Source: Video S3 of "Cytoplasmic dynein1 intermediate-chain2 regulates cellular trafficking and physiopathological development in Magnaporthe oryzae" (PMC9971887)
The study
The authors study MoDync1I2, the predicted intermediate chain 2 of cytoplasmic dynein 1, a microtubule motor, in Magnaporthe oryzae. They delete, overexpress and GFP-tag it and examine growth, spore formation, infection and transport inside cells.

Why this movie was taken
It is part of the basic description of where the tagged protein is at different stages; other movies cover vegetative hyphae and appressorium formation. It shows a conidium (asexual spore) of a strain carrying MoDync1I2-GFP; the text says the construct was put into the wild-type strain Guy11. Single panel: green is MoDync1I2-GFP, grey is the transmitted-light image (DIC). No separate marker labels microtubules or nuclei. The printed clock (h:min:s) runs from 0:00:00.174 to 0:05:59.008, with 23 frames, so about 16 s apart if evenly spaced. Scale bar 10 µm. The video was identified from file order and the merged view of a conidium.

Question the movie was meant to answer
Where is MoDync1I2-GFP in the conidium, and does its distribution change over about six minutes?

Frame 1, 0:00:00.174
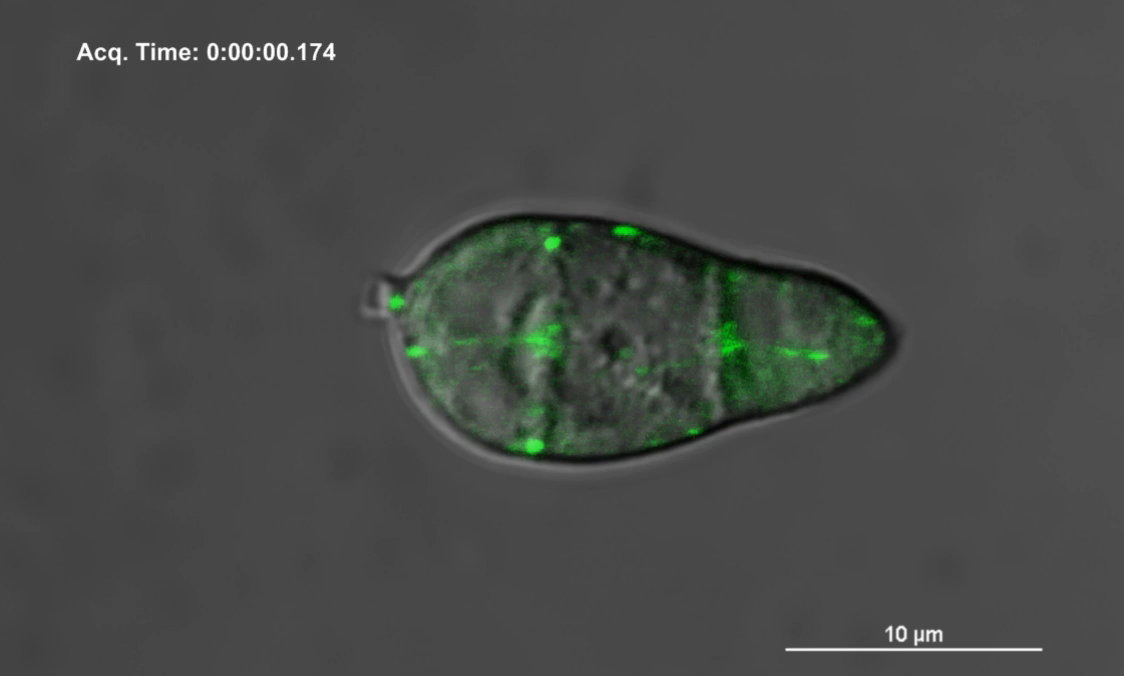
A conidium of *Magnaporthe oryzae* is a dormant dispersal unit of three cells, each typically with one nucleus. Here the basal cell still carries the stub where it was attached to its conidiophore, two septa mark off the middle cell, and the apical cell tapers to the tip. Cytoplasmic dynein 1 carries cargo toward microtubule minus ends; its intermediate chain holds the heavy chains to the light chains and to dynactin. In *Aspergillus nidulans*, dynein gathers in comets at microtubule plus ends [PMC7649786], and the septal pore can organise microtubules, though this is not general among fungi [PMC10823093]. The movie asks where MoDync1I2-GFP sits in a resting spore and whether it moves over six minutes. Untagged protein should also be present, since the host strain is wild type.

At the start, the spore is ungerminated and MoDync1I2 is already unevenly distributed. It concentrates at the middle of both septa, in bright cortical spots, including two where the basal septum meets the side wall, and near the attachment stub. Thin streaks run from the septal pools in all three cells, probably dynein on microtubules, though no marker confirms this: one spans the basal cell to a spot on its end wall, one lies in the apical cell, and a fainter one, about 3 µm long, reaches the apical septum from inside the middle cell. A diffuse pool, strongest in the apical cell, is probably unbound protein; the granular middle cell has little. One frame cannot show which spots are mobile.

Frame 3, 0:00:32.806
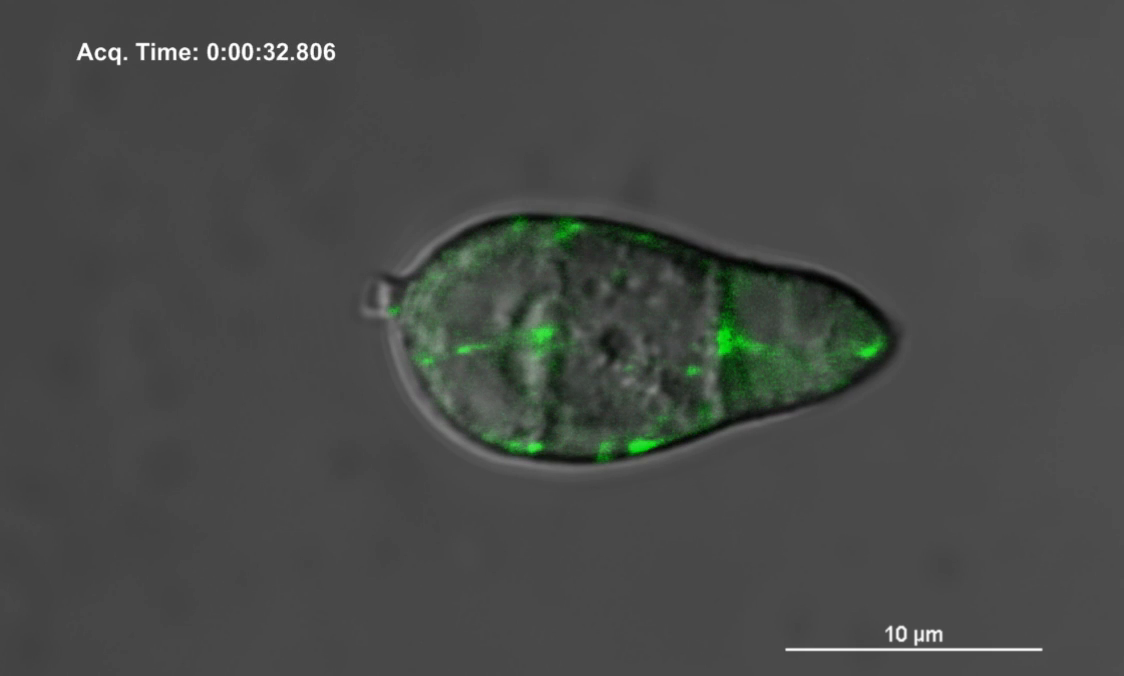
MoDync1I2 now separates into a persistent population at the septa and a changing one elsewhere. The pools at the middle of both septa persist throughout, whereas most cortical spots do not. The spots where the basal septum meets the side walls dim within 16 s, and by 32 s bright patches line the middle cell's side wall. The stub spot fades more gradually over 32 s, so cortical sites differ in how long they hold dynein.

In the basal cell, the line between septal pool and end wall is still there at 32 s, but its bright segments have changed position, as expected if dynein moves or rebinds along a lasting track. In the apical cell, the axial streak dissolves into haze, then a new one extends from the septal pool and a bright spot appears at the tip.

Streaks repeatedly meeting the septal centres suggest that microtubules are organised there, with dynein perhaps collecting at minus ends; in *A. nidulans*, dynein forced into its active state moves from plus ends to minus ends at the septum [PMC7649786]. Binding at the septal pore is an alternative. The spots could be dynein on growing microtubule ends or motor-driven cargo, but a motor could cross a cell between frames, and spots can leave focus, so direction and speed cannot be assigned. The spore's shape is unchanged, so this traffic occurs without visible germination.

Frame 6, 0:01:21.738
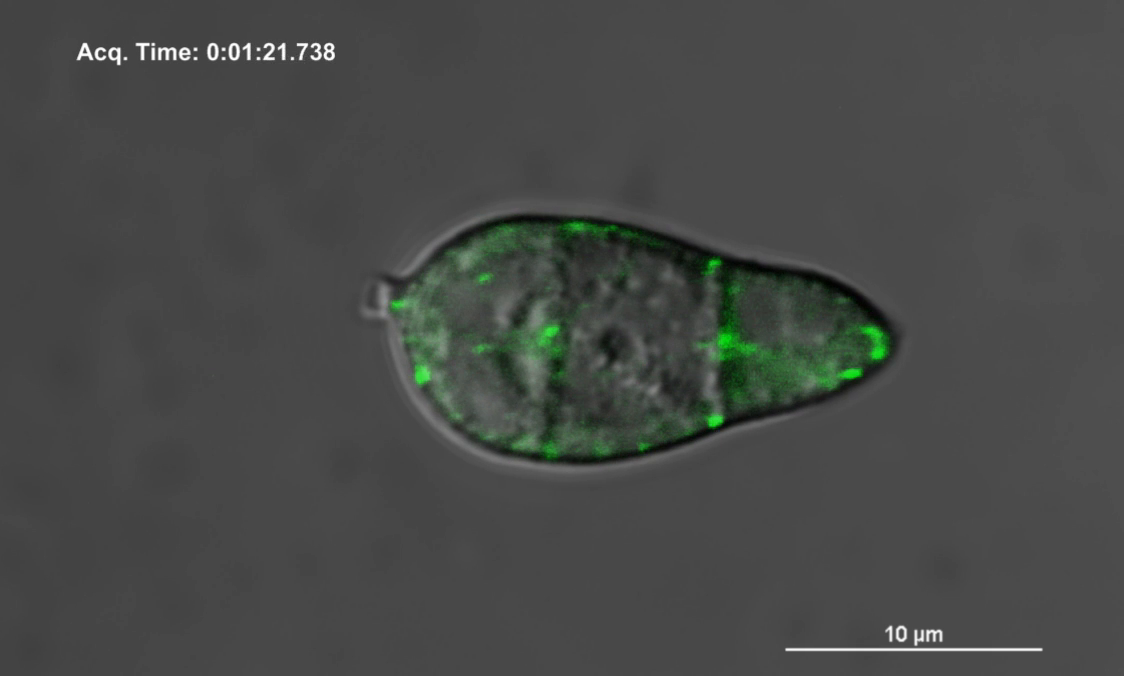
MoDync1I2 is building up at the apical tip, where it now holds through several frames. The single spot there at 32 s holds the extreme tip at 49 s, when a faint line nearly joins it to the apical septum, spreads into a crescent with short backward arms by 65 s, then is a thinner cap with a separate patch behind it. Dynein is probably gathering where microtubules end against the apical cortex, as it does at plus ends in other fungi. This fits minus ends near the septum, although cortical capture or docked cargo is possible. The tip has not bulged, so this is not visible germination.

In the middle cell, the side-wall patch shifts about 1.6 µm toward the apical septum in 16 s, if it is the same patch. That is about 0.1 µm/s, slow for a motor but within the 0.1–0.2 µm/s at which MoDync1I2 comets travel in hyphae in another movie of this study, so a microtubule end is plausible. The patch has largely gone by 65 s, when a bright elongated particle appears deep inside the same cell; it too is lost by 81 s. Traffic is therefore not confined to this cell's cortex, despite its weak diffuse pool. At 81 s spots occupy both corners of the apical septum, and the stub spot returns, suggesting preferred sites that are repeatedly reoccupied.

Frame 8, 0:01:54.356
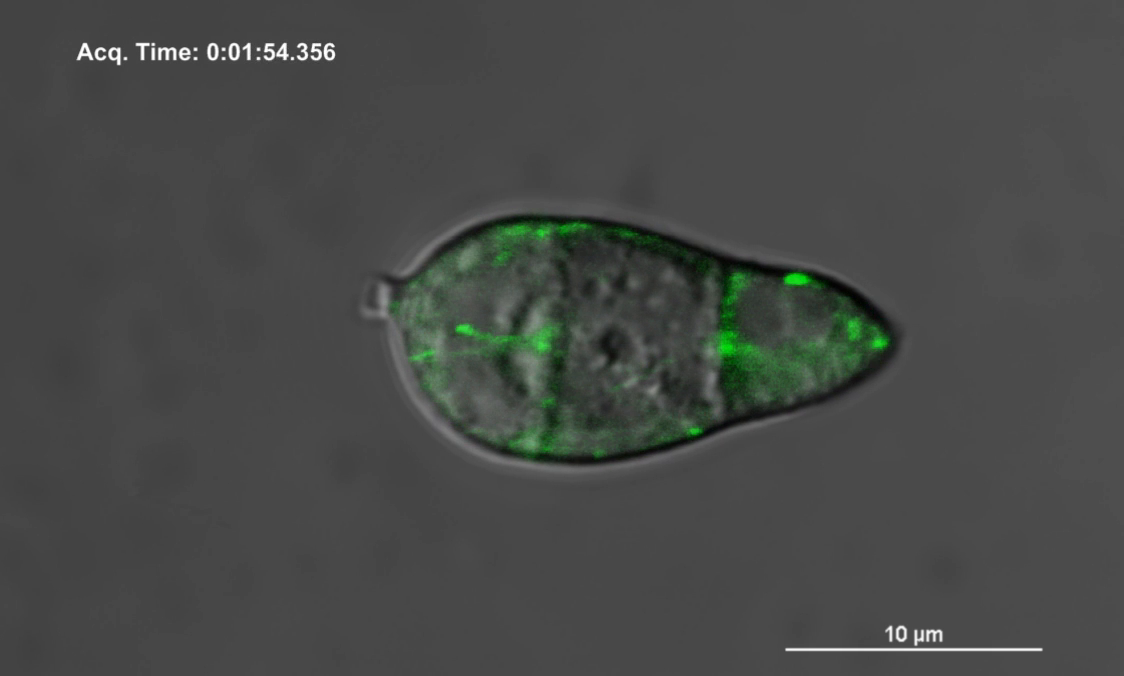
MoDync1I2 in the basal cell now marks two tracks fanning out from one septal pool, which supports an organising site there. At 98 s a faint axial streak meets the pool. By 114 s one line runs about 3 µm from it to a bright bead inside the cell, and a fainter second line runs about 4.5 µm to the end wall, where an earlier line ended. A bead at the far end fits dynein riding a plus end, with the minus end near the septum, although cargo on a track would look similar in one frame. In the middle cell, a thin line slants toward the apical septum at 98 and 114 s, so this cell probably has a track too. The pools at both septa nevertheless sit mainly on the faces away from the middle cell, so they probably belong largely to the basal and apical cells.

In the apical cell, a streak links septum and tip at 98 s, then is lost in haze by 114 s. The tip cap shrinks to a small spot with a patch behind it, so the earlier build-up was not sustained, though the tip stays occupied. A bright new spot appears on the apical side wall, and the septal-corner spots seen at 81 s have gone by 98 s, showing that cortical dynein is still turning over.

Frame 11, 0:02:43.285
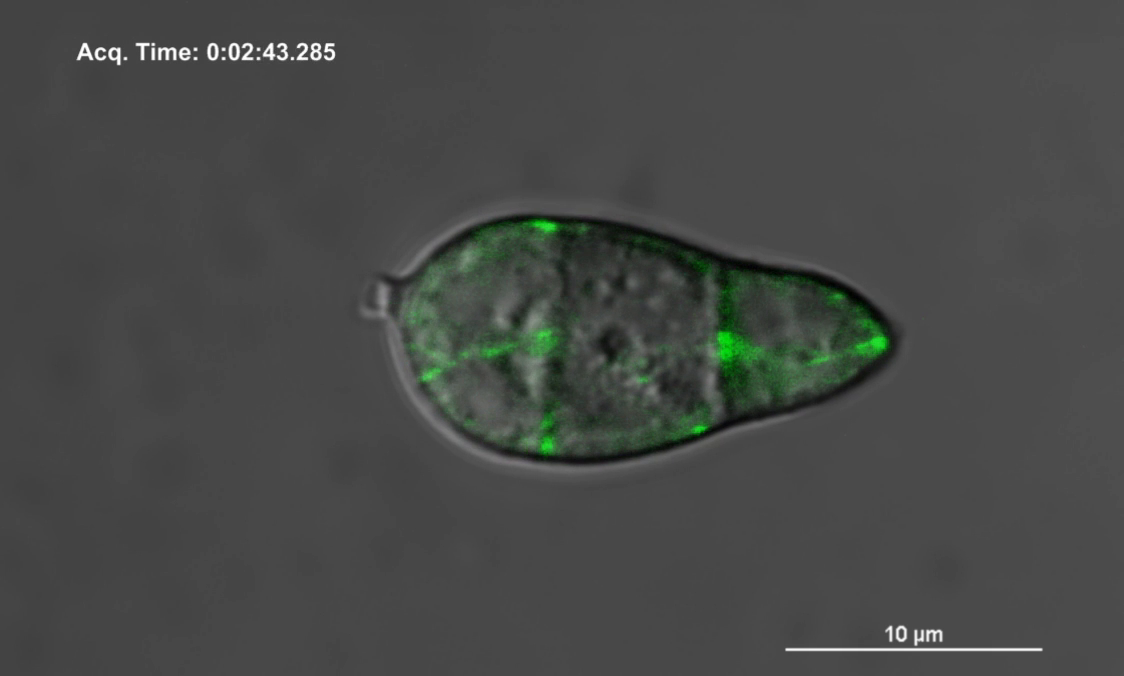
MoDync1I2 again marks nearly continuous lines from septum to distant cortex, strengthening the case for septum-anchored microtubule tracks. At 130 s a line spans most of the apical cell, with a bright segment along it; by 163 s a streak reaches back from a brighter tip. In the basal cell, the bead dims without moving farther out by 130 s and is lost by 147 s, so no growth was seen. By 163 s, however, a line about 5 µm long joins the septal pool to the far cortex, with a bright outer end.

The middle cell's track is clearest at 130 and 147 s, when a streak from its interior meets the apical septal pool. That pool may therefore serve both cells, although passage through a septal pore is possible.

One corner of the apical septum becomes the brightest cortical site at 130 and 147 s, with dynein spread onto the adjoining wall and along the septal face, before fading by 163 s. The basal septum's corners are occupied at 130 s, dim at 147 s and bright again at 163 s. Repeated microtubule contact or cargo arrival could explain this reuse. Spots flanking the tip appear only briefly, while the septal centres persist.

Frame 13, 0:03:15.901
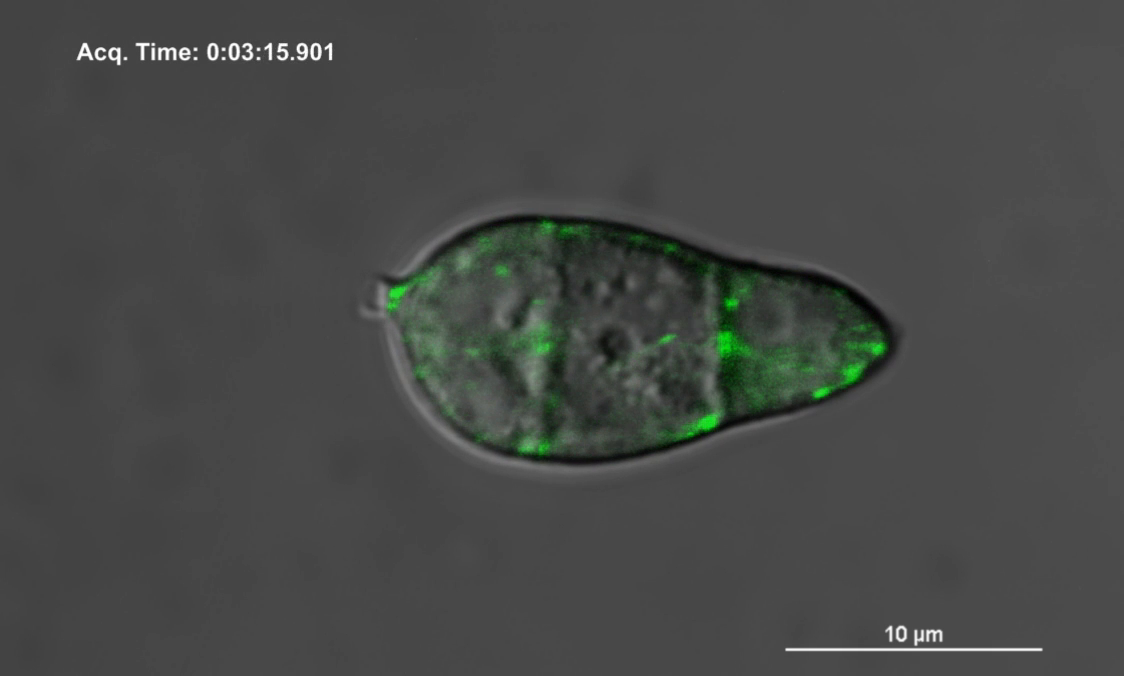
MoDync1I2 shifts from long internal tracks to the cell ends and cortex, suggesting that each track stays loaded for only tens of seconds. The basal cell's line still joins septal pool and end wall at 180 s, now bowed around a smooth, rounded region, but by 196 s only a diffuse band is left. In the apical cell a new beaded line leaves the septal pool at 180 s, then gives way to short streaks converging on the tip and spots along the adjoining side wall. Microtubule shrinkage, dynein unloading or tracks leaving focus could each explain this.

In the middle cell, a spot on one side wall beside the apical septum moves about 0.4 µm toward the corner between 163 and 180 s and gains a tail by 196 s. Its 32 s persistence shows that some cortical sites hold dynein for longer, probably through anchoring or repeated arrivals. The stub site refills too, supporting reuse.

Both septal pools persist but become smaller or patchier, so they are probably stable sites with exchanging contents. A bright streak inside the middle cell at 196 s, with a thin line trailing behind it, points toward the apical septal pool, again suggesting a track there.

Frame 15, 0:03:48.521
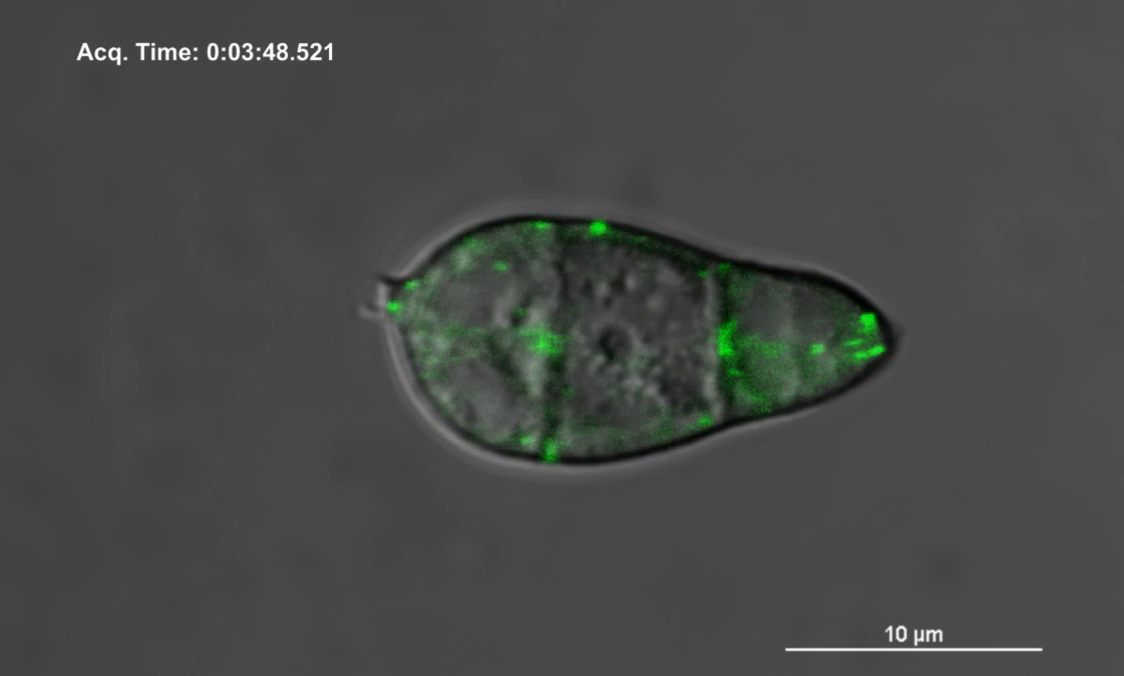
MoDync1I2 collects at several separate points in the apical tip at once, so more than one microtubule probably ends there. The neighbouring side-wall spots mostly clear by 212 s. By 228 s, about 1 µm axial streaks lie side by side at the tip, with a bright spot on its flank and another about 2.7 µm behind. Such short streaks resemble the dynein comets on microtubule plus ends in other fungi, though clustered cargo could look similar. No continuous line links them to the septum, only a short streak and then a hazy band leaving its pool.

The basal septal pool, weak at 212 s, is broader and brighter by 228 s, supporting a stable site with exchanging contents, although focus could contribute.

Some cortical sites now hold dynein for longer. The stub site stays bright from 196 to 228 s. In the middle cell, the spot beside the apical septum dims by 212 s but is still detectable there at 228 s, so this site is partly emptied rather than abandoned; a separate streak lies just behind it at 212 s. On the opposite wall, a spot near the basal septum may have moved about 1 µm in 16 s, or been replaced.

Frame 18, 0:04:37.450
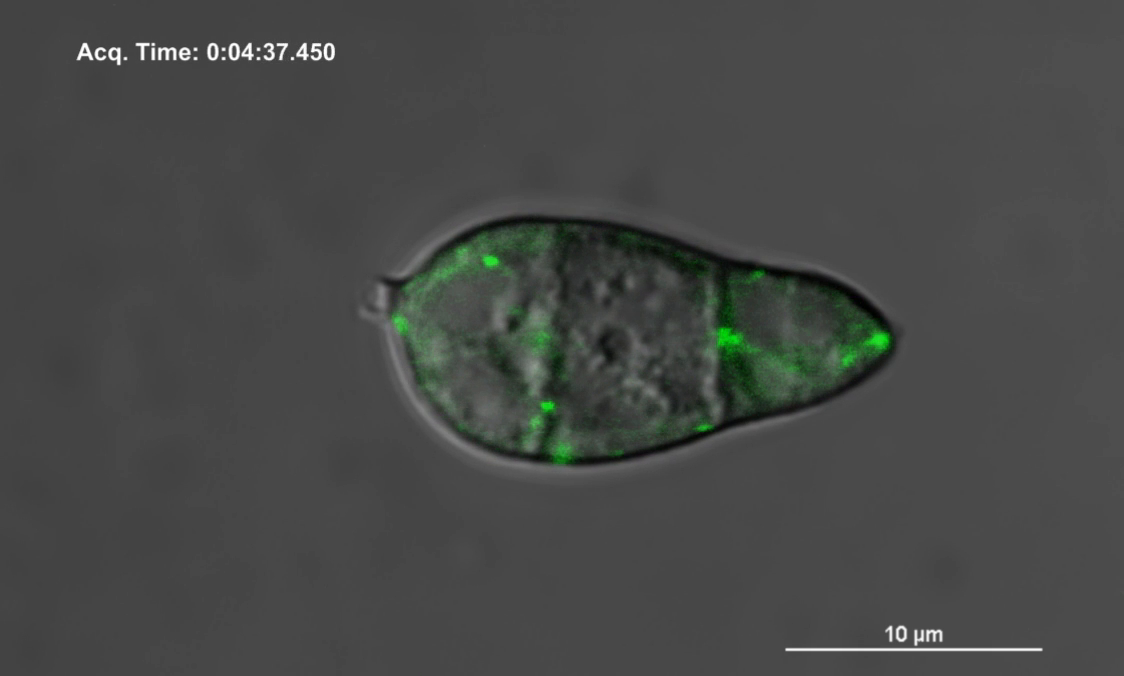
MoDync1I2 again forms a track across the apical cell, supporting microtubules that repeatedly regrow or refill with dynein between septum and tip. At 245 s a beaded line reaches from the septal pool to the tip; by 261 s it has broken into short pieces, and by 277 s an oblique streak leaves the pool instead. Dynein at the apex goes from one main spot to two flanking ones and back, so several tracks probably converge there.

The septal pools now differ: the apical one condenses into a bright focus, while the basal one fades to a weak haze. The sites persist while their contents change, although focus could contribute.

One interior spot in the basal cell has outlasted all other mobile-looking spots. It was already there at 196 s, dimmed at 212 s, and by 277 s has shifted only about 0.5 µm in some 80 s while becoming more than twice as bright. It borders a smooth, rounded region, possibly a nucleus or vacuole, so it could be tethered cargo or a spindle pole body. Meanwhile, a spot at one corner of the basal septum, in place since 212 s, stays until 261 s and then vanishes, while the opposite corner empties and refills, so corner sites range from brief stops to holds of nearly a minute.

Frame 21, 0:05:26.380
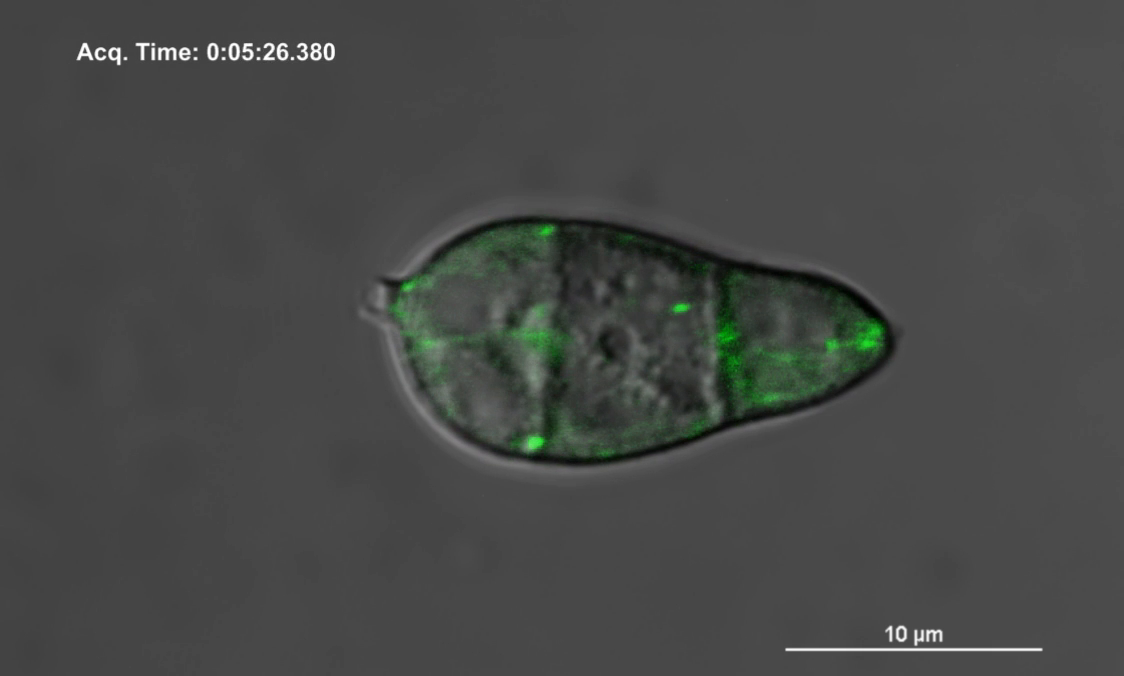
MoDync1I2 reoccupies the basal cell's septum-to-cortex route, so its loss there was reversible. The basal septal pool brightens by 294 s, bears short streaks at 294 and 310 s, and by 326 s gives rise to a thin line about 5 µm long, reaching the end wall near the stub. The order suggests outward microtubule growth, though dynein loading onto an existing track would look similar. The line passes between two smooth, rounded regions, probably vacuoles or nuclei that confine tracks to the cytoplasm between them.

The long-lived basal interior spot elongates at 294 s, when a thin streak curves from it around one rounded region toward the basal septum. By 310 s the spot is gone and only a faint streak remains. It had held for nearly 100 s and moved less than 1 µm, so I now favour paused cargo on a track over a spindle pole body, unless it left focus.

In the apical cell, an oblique beaded line from the septal pool fades after 294 s, while the tip changes from one spot to a broad cap, then several spots. A bright particle again appears inside the middle cell at 326 s, as at 65 s, so this cell's interior carries occasional traffic.

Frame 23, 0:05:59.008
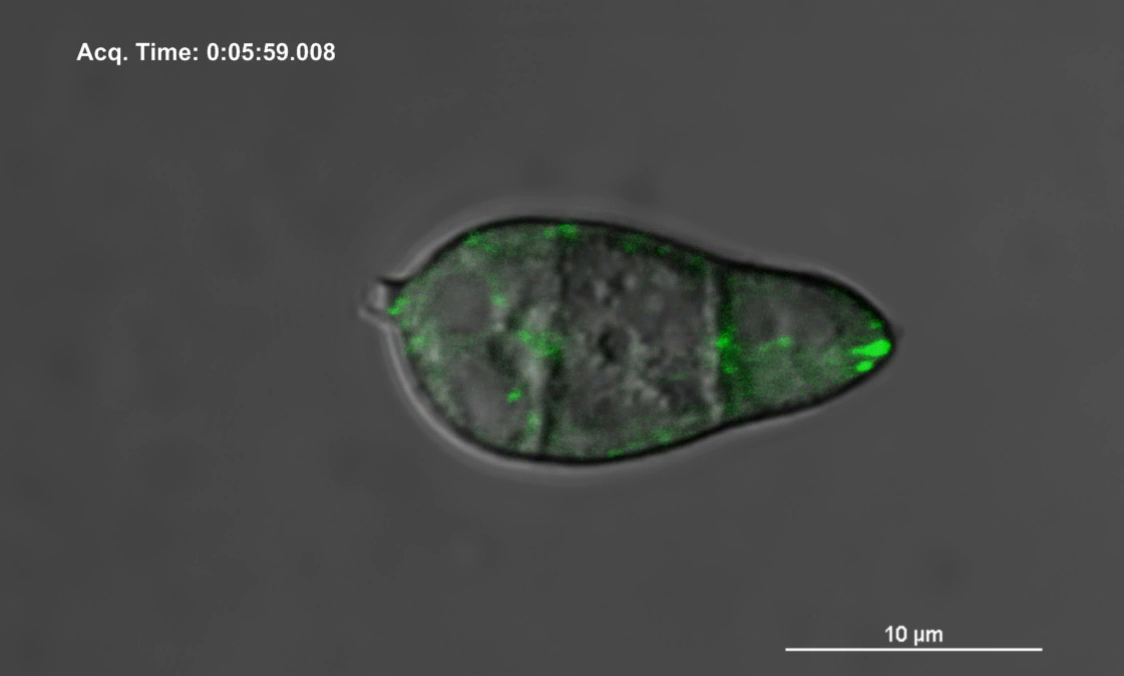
MoDync1I2 ends the movie strongly concentrated at the apical tip, after a brief low. The tip holds only a weak cap and an oblique flank streak at 343 s, but by 359 s has a bright wedge about 1.5 µm long with smaller streaks beside it, even though overall fluorescence has fallen, probably by bleaching. Several converging microtubules probably deliver dynein there in bursts, as plus-end comets or clustered cargo. The tip has not bulged, so germination is still not visible.

The basal track shortens to a bright segment near the pool by 343 s and is largely gone by 359 s, again a short-lived route. When the middle cell's particle disappears, a bright spot appears about 2 µm away at the apical septum's corner and a fainter streak at a similar distance inside the cell; either could be the same cargo, so its path is unknown. The bright spot at the basal septum's corner persists to 343 s, then is lost as another appears about 2 µm inside the basal cell, possibly released cargo.

Over six minutes, the septal centres and tip are the most persistent sites, though their contents fluctuate, while tracks and most other spots turn over within tens of seconds; a few hold for about 50 to 100 s. Septum-anchored microtubules remain the best explanation, but need a microtubule marker to confirm.

